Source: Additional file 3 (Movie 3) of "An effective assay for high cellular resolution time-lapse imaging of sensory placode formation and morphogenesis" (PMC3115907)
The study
The authors electroporate reporter constructs into the surface ectoderm of chick embryos in ovo, cut transverse slices of the head, culture them in collagen at 38°C and film the trigeminal ophthalmic placode region by widefield fluorescence.

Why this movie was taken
It belongs to the part on cell division in the placodal ectoderm, imaged at stages 13-14. No treatment beyond reporter electroporation is described. Single panel, greyscale: H2B-RFP marks chromatin in transfected cells, which may be placodal or non-placodal. Labels in the first frame mark ectoderm (ecto) and mesenchyme (mes); the ectoderm's basal side faces the mesenchyme, its apical side faces away. 24 µm z-stack, 20× objective, one time point every 3 min, 60 min in total according to the caption, played at 6.5 fps. No clock or scale bar is visible in the frames supplied.

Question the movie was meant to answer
Do labelled cells divide during filming and, if so, at what depth in the ectoderm and with what orientation relative to its apical surface?

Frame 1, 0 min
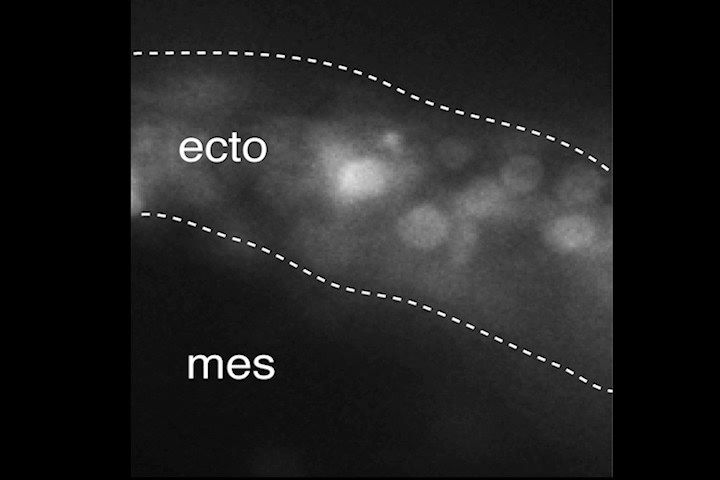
The surface ectoderm at the trigeminal ophthalmic placode level is an epithelium lying over cranial mesenchyme. Its placodal cells give rise to sensory neurons, which at these stages leave through the basal side to join the forming ganglion; other studies indicate that many have already stopped dividing by then. Cells that stay must keep dividing to maintain the sheet. In pseudostratified epithelia, nuclei usually rise to the apical surface for mitosis, and the spindle's angle determines whether both daughters stay side by side in the layer or one is set deeper. H2B-RFP, built into nucleosomes, lets chromatin report this directly: condensation, a metaphase plate, then two separating masses.

At the start, labelled nuclei sit at several depths between the apical and basal borders, as expected of a multi-level epithelium. Most are round or oval with smooth, diffuse chromatin, consistent with interphase, and none shows a clear plate or paired anaphase masses. The brightest nucleus, at mid-depth, could be condensing, but it may simply carry more reporter, and widefield blur hides its texture. The small bright body just apical to it may be a chromatin fragment from a dying cell. No distinct labelled nucleus lies in the mesenchyme near the border, so this frame gives no evidence of delaminated cells.

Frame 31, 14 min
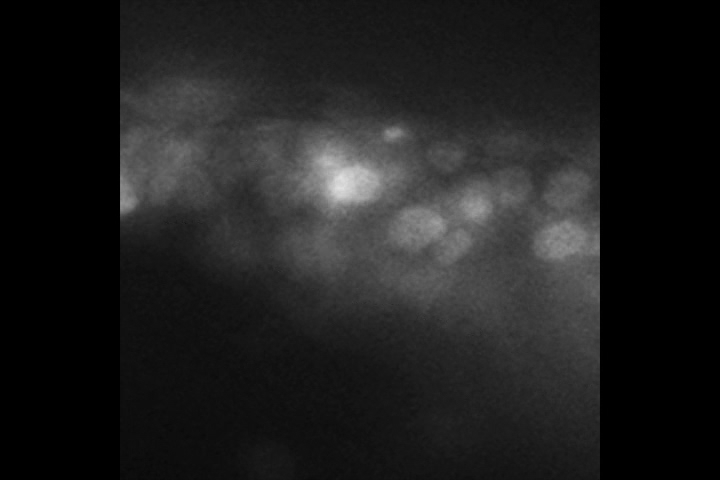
The labelled ectodermal cells are still in interphase as far as the chromatin shows. The opening image is held on screen, so this is only the second time point, about 3 min of real time later, and at the stated interval each new image adds 3 min. Over so short a step the lack of a metaphase plate or a split nucleus says little about how often these cells divide. Nuclear outlines are sharper and some nuclei now look mottled, but because this affects many at once, better focus is likelier than synchronous condensation. The brightest nucleus now resolves as a smooth-edged oval, which weakens the earlier suggestion that it was condensing. One mid-depth nucleus among the neighbouring cluster looks smaller and brighter than before, so it is the one to watch, though focus could explain that too.

The nuclei largely keep their places in the ectoderm, as expected over 3 min. The pale nucleus beside that compact one sits slightly more basal, but by only a small fraction of a nuclear width and no more than another nucleus farther along, so it is not evidence of nuclear migration. The small bright body has separated further from the brightest nucleus and lies nearer the apical side. It is much smaller than a nucleus, so a dying-cell fragment remains plausible. No distinct nucleus has entered the mesenchyme.

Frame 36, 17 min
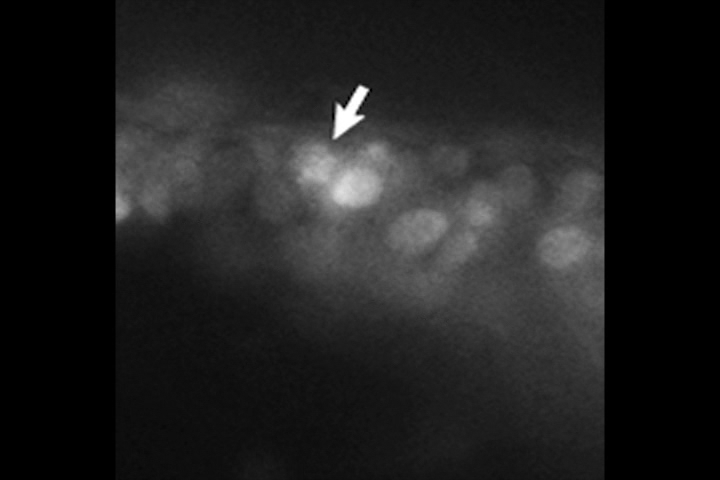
One labelled cell in the apical half of the ectoderm may be preparing to divide. Beside the brightest nucleus, where there was only a blurred glow, a nucleus now resolves with lumpy chromatin and an uneven outline, and the authors' arrow singles it out. This could be early condensation. It lies about half a nuclear width apical to the brightest nucleus and among the more apical labelled nuclei, but by the authors' opening outline it is nearer mid-depth than the free surface. A pseudostratified epithelium would be expected to place mitosis at the surface itself, so its depth is only a weak pointer. There is no metaphase plate or separated pair yet, so neither division nor spindle orientation can be read. The change arrives in one abrupt step along with a focus shift across the slice, so the nucleus may simply have come into view.

The compact mid-depth nucleus flagged earlier is now fainter and less sharply defined, which weakens it as a mitotic candidate. The small apical body is no longer distinct; a diffuse bright patch now lies closer to the brightest nucleus, but whether they are the same object is uncertain. The brightest nucleus stays smooth and oval, consistent with interphase.

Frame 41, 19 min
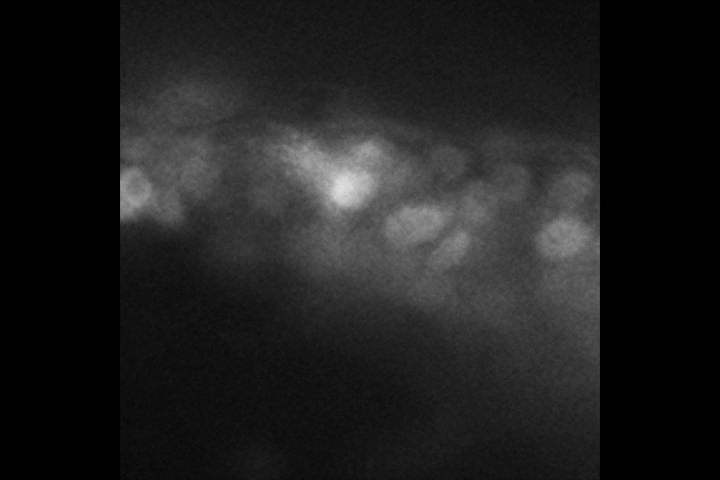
The arrowed cell in the apical half of the ectoderm has changed its chromatin profile, but not in a way that proves mitosis. Its lumpy, compact nucleus has given way to a diffuse oblique band running from the apical side toward the brightest nucleus. In a dividing cell, chromosomes gathering toward a plate could produce an elongated profile like this. However, the band is broad and soft-edged rather than dense and narrow, and the brightest nucleus has blurred too, so a focus change or overlapping nuclei could explain it equally well. The spindle axis therefore cannot be read, and no separated daughter masses are visible.

The elongated nucleus in the mid-to-basal ectoderm is sharper, while the compact one above it has faded further, again consistent with a different focal plane. A nucleus at the edge of the field, near the basal border, now shows a bright rim around a darker centre. This may be an interphase nucleus with a chromatin-poor nucleolus; a prometaphase ring is possible but less likely from one view.

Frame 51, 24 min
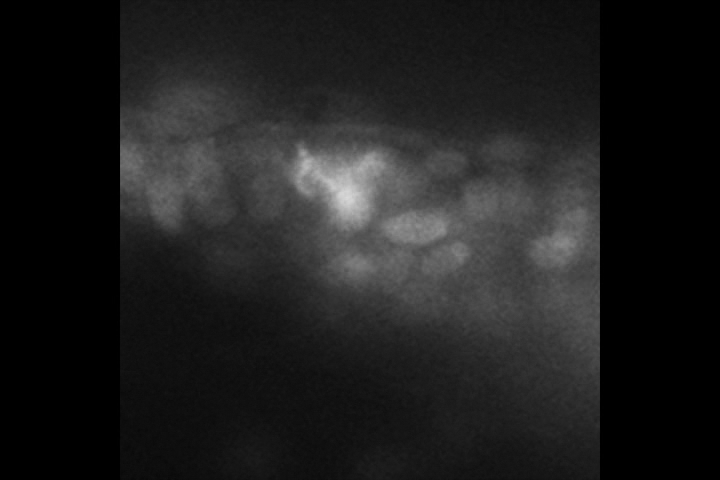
The arrowed cell in the apical half of the ectoderm now looks more like a cell entering mitosis. At the previous time point, 3 min earlier, its chromatin is a compact, lumpy mass against the brightest nucleus. Now that mass has become jagged, with a sharp apical point and a curved, hook-like side. An intact envelope normally keeps an interphase nucleus smooth, so this outline suggests condensed chromosomes no longer held inside one, probably in prometaphase as microtubules begin to capture them. Focus has shifted again, but the neighbouring mid-depth nucleus stays smooth and oval as it sharpens, so focus alone explains the jaggedness less well. Overlapping nuclei or a dying cell remain possible. There is still no plate, so the division axis cannot be read.

The diffuse band of two time points ago was probably this nucleus blurred or overlapped rather than a plate forming, since it did not persist. The rimmed nucleus at the field edge is lost from view, leaving its state unresolved, and no separated daughter masses are visible anywhere.

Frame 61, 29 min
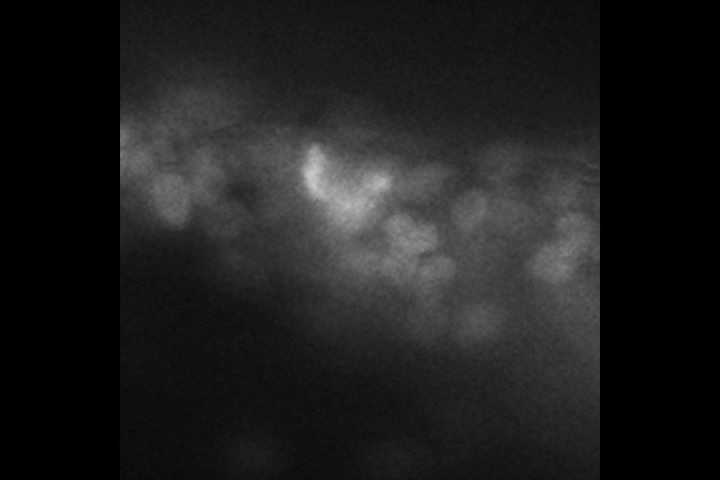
The arrowed cell in the apical half of the ectoderm may now be lining up its chromosomes. Its jagged chromatin first gathers into a compact, blunt mass, and 3 min later it is a narrow, slightly curved bar standing steeply, roughly 20° off the apical-basal axis. In a prometaphase cell, microtubules capturing and balancing sister kinetochores would pack the chromosomes in this way over several minutes. If this is a metaphase plate seen edge-on, the spindle lies roughly parallel to the surface, and a division along it would leave both daughters side by side in the epithelium. A tilted or overlapping nucleus could look similar, because focus shifts again and the brightest nucleus blurs.

A second compact bright spot sharpens on the other side of the brightest nucleus, but it was already visible as an arm one to two time points ago and does not match the bar, so I would not call the two separating daughters. The smooth mid-depth oval now looks lobed, probably through overlap. A blurred nucleus appearing near the basal border does not demonstrate delamination.

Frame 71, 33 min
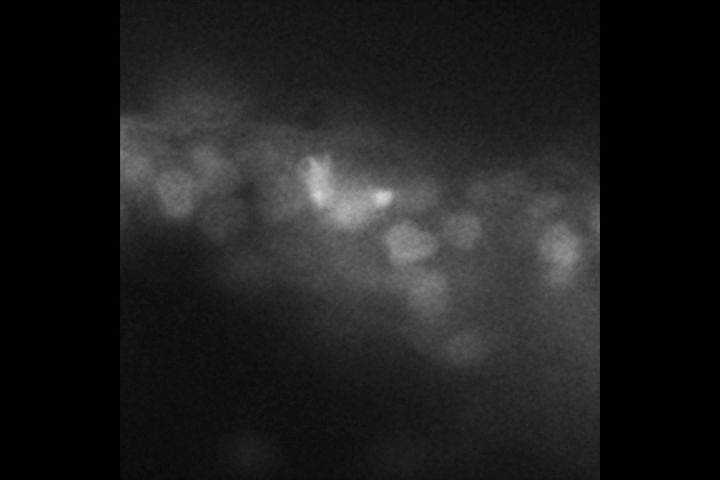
The arrowed cell in the apical half of the ectoderm has very probably reached metaphase and may now be starting anaphase. Three minutes after the curved bar appeared, its chromatin is a straight, dense, sharp-edged bar, just what a plate of chromosomes balanced between two spindle poles looks like edge-on, and this strengthens the earlier plate reading. The plate leans by about 35° from the local apical-basal axis, more than the bar before it, so the spindle is probably oblique, though still closer to parallel than perpendicular to the surface. Plates can rock before anaphase, so this does not fix the division axis.

At the next time point the bar is more upright, broader and forked at its apical end, still joined basally. Once cohesin is cut, sister chromatids pull apart, and an uneven start could give this fork. A plate rotating out of edge-on view, or a focus change, could do the same, and no gap separates two full masses yet.

The compact spot beyond the brightest nucleus is brighter but too small and distant to be a daughter; it could be a dying-cell fragment. Neighbouring mid-depth nuclei remain rounded, consistent with interphase.

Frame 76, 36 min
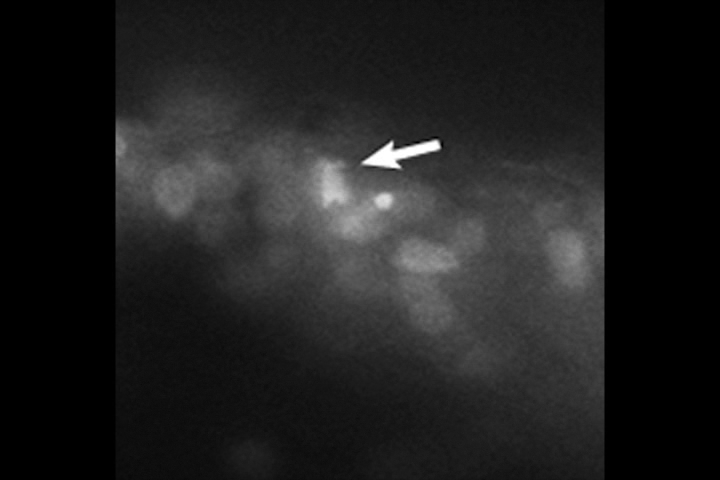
The arrowed cell in the apical half of the ectoderm still holds its chromosomes in one mass, so completed anaphase separation is not yet visible. The apical fork seen 3 min earlier has largely closed. Anaphase movement usually takes only minutes, so this weakens the idea that sister chromatids had begun to part then; a longer metaphase now seems likelier, about 9 min since the bar first appeared. The chromatin is shorter and blockier, with a ragged apical corner and a small basal notch. Chromosome arms protruding from a tilting plate would give this outline, but two sister sets just starting to part could look similar. The mass is now so block-like that its long axis is poorly defined, though it still seems to stand steeply, so a spindle closer to parallel than perpendicular to the surface remains likely.

The compact body nearby is now a smooth, dense sphere, clear of the brightest nucleus. This fits a pyknotic fragment of a dying cell better than a daughter. The mid-depth lobed nucleus now appears as a smooth oval, supporting overlap or focus as the cause of its earlier shape.

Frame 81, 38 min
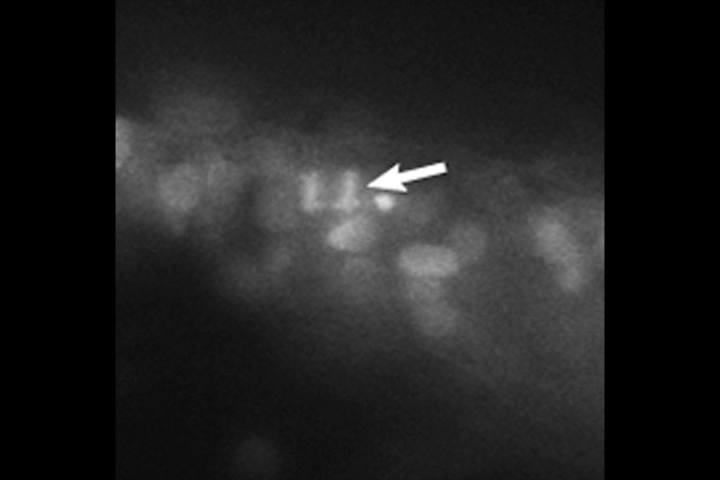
The arrowed cell has entered anaphase, so this labelled ectodermal cell is dividing. Between one 3-min time point and the next, its single chromatin mass has been replaced by two matching parallel bars with a dark gap between them. Once separase cuts cohesin, shortening kinetochore fibres and an elongating spindle would pull the sister sets apart within a few minutes. Each bar is dimmer than the parent mass, as expected if its H2B-RFP-labelled chromatin has been shared out, though focus also affects brightness. Small projections from the bars' basal ends into the gap are probably trailing chromosome arms.

Both sets lie in the apical half of the ectoderm at similar depth, and the line joining them is within about 10° of the apical surface. That would place both daughters side by side in the epithelium. The leaning plate of 9 min ago has therefore given way to a nearly planar division. H2B-RFP does not show the membrane, so cytokinesis is unproven.

The blocky, notched mass of 3 min ago was therefore probably late metaphase or the very start of separation. The dense sphere persists outside the pair, confirming it is not a daughter of this division.

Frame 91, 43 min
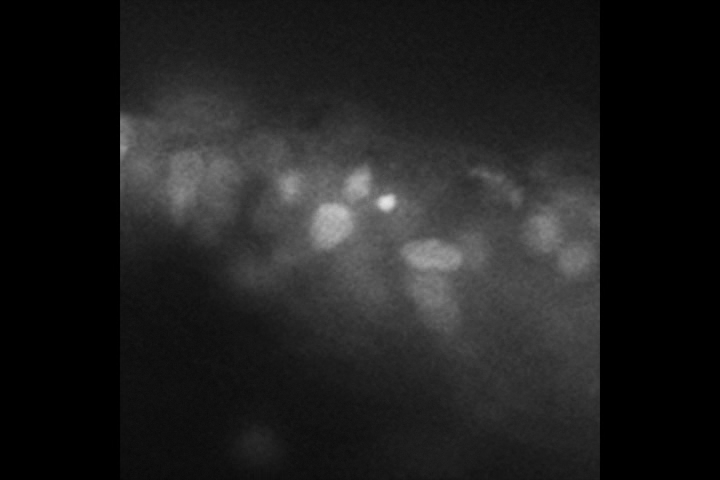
The arrowed cell has carried its sister chromatid sets through late anaphase and is probably in telophase. The distance between the sets nearly doubles over one 3-min step, then stays about the same at the next. That fast-then-stalled movement fits an elongating spindle pushing its poles apart and then stopping, probably as a contractile ring pinches the cell between them. The bars have also shortened into compact masses, as chromosomes do when they cluster before new envelopes form. One daughter is fainter, but focus could explain that.

Both daughters remain in the apical half of the ectoderm at similar depth. The authors' dashed line stands steeply across the ectoderm between them, close to the local apical-basal axis, supporting a division nearly parallel to the surface that keeps both in the layer. Membranes are unlabelled, so cytokinesis remains inferred.

A second cell, farther along and closer to the apical border, now shows a thin, ragged, oblique band of chromatin where only faint haze lay before. This could be a metaphase plate seen at a slant or prometaphase chromosomes, but it arrives in one step and may simply have come into focus. The elongated nucleus beside it now resolves as two round ones; with no plate seen beforehand, these are more likely overlapping interphase nuclei than another division. The dense sphere persists unchanged, consistent with pyknosis.

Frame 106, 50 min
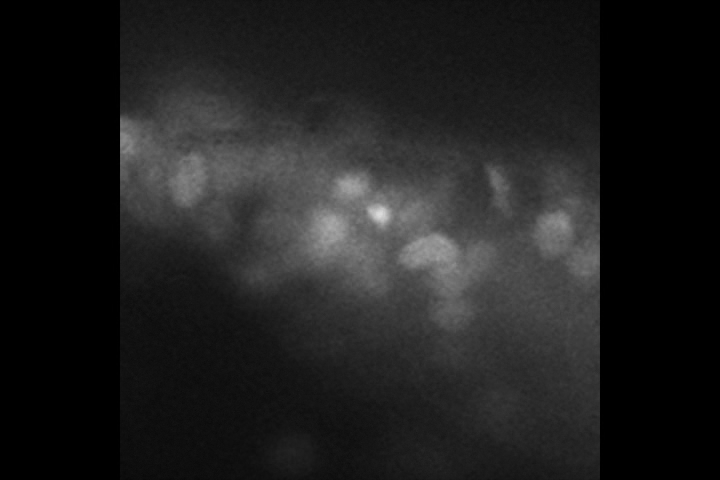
The second labelled cell, near the apical border farther along the ectoderm, is probably in mitosis. Its thin, ragged oblique band becomes an irregular, patchy cluster at the next time point and a narrow upright bar 3 min after that, still present now. Microtubules gathering scattered prometaphase chromosomes onto a plate would produce this sequence. So would a finished plate swinging round, and in the companion movie of the same tissue a metaphase plate does swing between upright and oblique from one time point to the next. As it stands, the plate is steep to the apical surface, which would put the spindle closer to parallel than perpendicular, but a plate that rocks does not predict the division axis. Focus also shifts and the bar is dim, so only separation would prove division.

In the first dividing cell, the fainter daughter fades from view while the other first rounds and then softens in outline. The rounding fits an envelope re-forming around decondensing chromatin, but the surrounding nuclei blur too, and the lost daughter's depth can no longer be followed.

The dense sphere becomes irregular and briefly shows a small satellite, further favouring apoptotic fragments. No delamination is visible.

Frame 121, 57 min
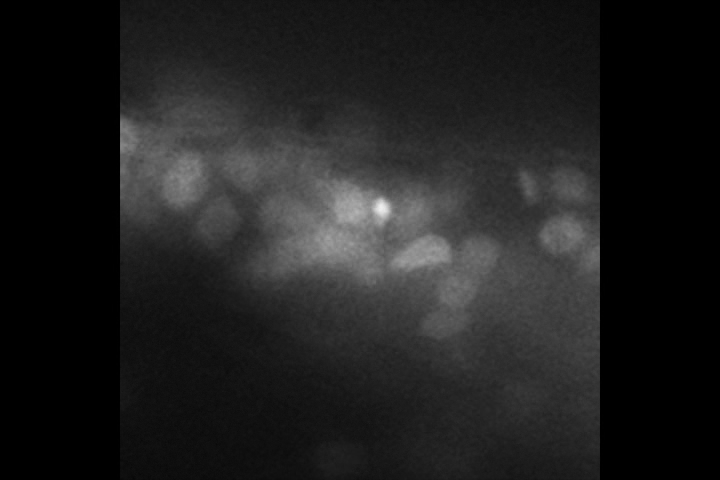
The second cell near the apical border has probably passed into anaphase, with only one sister set clearly in view. Its upright bar stays put for several time points. Then, within one 3-min step, a thinner bar about a quarter shorter stands farther along the ectoderm, displaced by about half a nuclear width while its neighbours move much less. The labelled chromatin in that bar is also about 40% less than in the bar before. Sister sets pulled apart along the apical surface would produce all of this, and the bars of the first division were similarly shorter than their plate. The sister, however, is missing: only a faint smudge lies on the opposite side of the old plate position, about twice as far away, and it never resolves as a matching bar. Whole-plate movement with a focus change remains possible, so this division is unproven.

The visible daughter of the first division becomes a larger, rounder, more diffuse nucleus, supporting chromatin decondensation after mitosis. It also settles basally by roughly half a nuclear width while others hold their depth, perhaps the start of its post-mitotic return. Its sister cannot be identified reliably.

The dense body turns bilobed, then compact again, without splitting lastingly, still fitting apoptotic debris. No delamination is visible.

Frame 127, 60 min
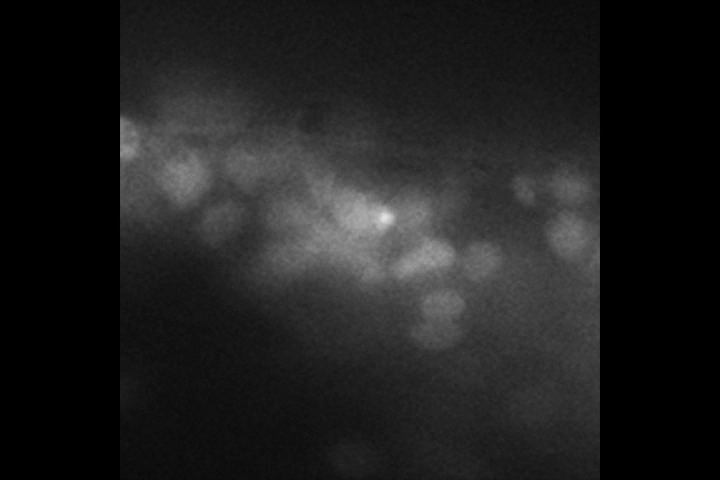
The second cell near the apical border still shows no matching pair of sister sets, so its division remains unproven as filming ends. Its visible bar is now shorter, broader and lumpier while staying at about the same depth. Chromosomes clustering in telophase would produce this, but so would a tilting plate or the focus loss that softens most nuclei in this step.

Deeper in the ectoderm, two of the three nuclei stacked toward the basal side move further basally in this step, each by about a third of a nuclear width, while the uppermost moves less. This is not an isolated jump. Over the last 12 min these two have crept basally by roughly half a nuclear width, while the uppermost and the neighbouring elongated nucleus moved far less, and the lowest now lies close to the basal border. This could be interphase nuclear migration or an early stage of exit, but focus changed along the way, and I see no clear delamination.

The movie therefore answers its question with one convincing division: in the apical half of the ectoderm, with sister chromatids separating nearly parallel to the surface, favouring retention of both daughters in the epithelium. Their later fate, and whether the cell was placodal, remain unknown.

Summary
The surface ectoderm is a multi-level epithelium over cranial mesenchyme. Its cycling cells maintain the sheet, while ophthalmic placodal neurons are known to exit the cell cycle before leaving basally (PMC9953625). Chromatin labelled with H2B-RFP shows mitosis directly. Times here count 3 min per new image, because the opening image is held on screen; early label times therefore run up to 11 min late. At the first two time points no labelled nucleus was clearly mitotic. From 6 min one cell in the apical half of the ectoderm, marked by the authors' arrow, looked lumpy, then jagged by 15 min, probably in prometaphase. Its chromosomes formed a bar by 21–24 min, very probably a metaphase plate. Two parallel sister sets appeared at 33 min, moved apart by 36 min and compacted by 39 min, fitting late anaphase to telophase. One daughter then faded from view; the other seemed to decondense by 57 min. A second, more apical cell showed an oblique band at 39 min and an upright plate-like bar from 45 to 51 min. At 54 min a thinner, displaced bar with less chromatin suggested anaphase, but no matching sister resolved. Most other nuclei looked interphase throughout. Two deep nuclei crept basally over the last 12 min, but focus shifts limited tracking and no clear delamination was seen.

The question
The movie answers it partly. One labelled cell clearly divides: the plate at 24 min and the paired sets at 33–39 min show it. It divides roughly a third to half of the way from the apical to the basal border, so in the apical half but not demonstrably at the surface; the border is drawn only at the start. The sister sets separate within about 10° of the apical surface, and the authors' dashed line at 36 min supports this. Both daughters therefore begin side by side. Tilt in depth cannot be read from this view. The second candidate (39–60 min) is probable but unproven. One division cannot establish a rule: in the companion movie a cell on the basal side of the same kind of ectoderm divides with a cleavage plane nearer parallel to the surface. Neither cytokinesis nor placodal identity is shown here.

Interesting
A dense, bright body stays beside the dividing cell, spherical by 30 min and irregular from about 42 min. It could be apoptotic debris, from normal turnover or from electroporation or slicing damage. I am moderately confident. Live caspase reporters, and caspase-3 staining of unelectroporated embryos, would test this.

The plate leaned about 35° from the apical-basal axis at 24 min, yet the sister sets separated nearly parallel to the surface at 33 min. The spindle may have rocked before settling. The companion movie shows a plate swinging between time points, and in fly wing discs spindle angles vary widely in prometaphase and metaphase and do not reliably predict the division (PMC4958339). My confidence is low to moderate, because tilt and focus could mimic it. Confocal imaging of spindle poles with a membrane marker, with and without LGN or dynein disruption, would test this.

The visible daughter moved basally by about half a nuclear width between 48 and 57 min as its chromatin became diffuse. This may begin a post-mitotic return to interphase depth, or be displacement by neighbours. My confidence is low. Longer tracking of both daughters, with myosin or microtubule inhibitors added after division, would help separate these.

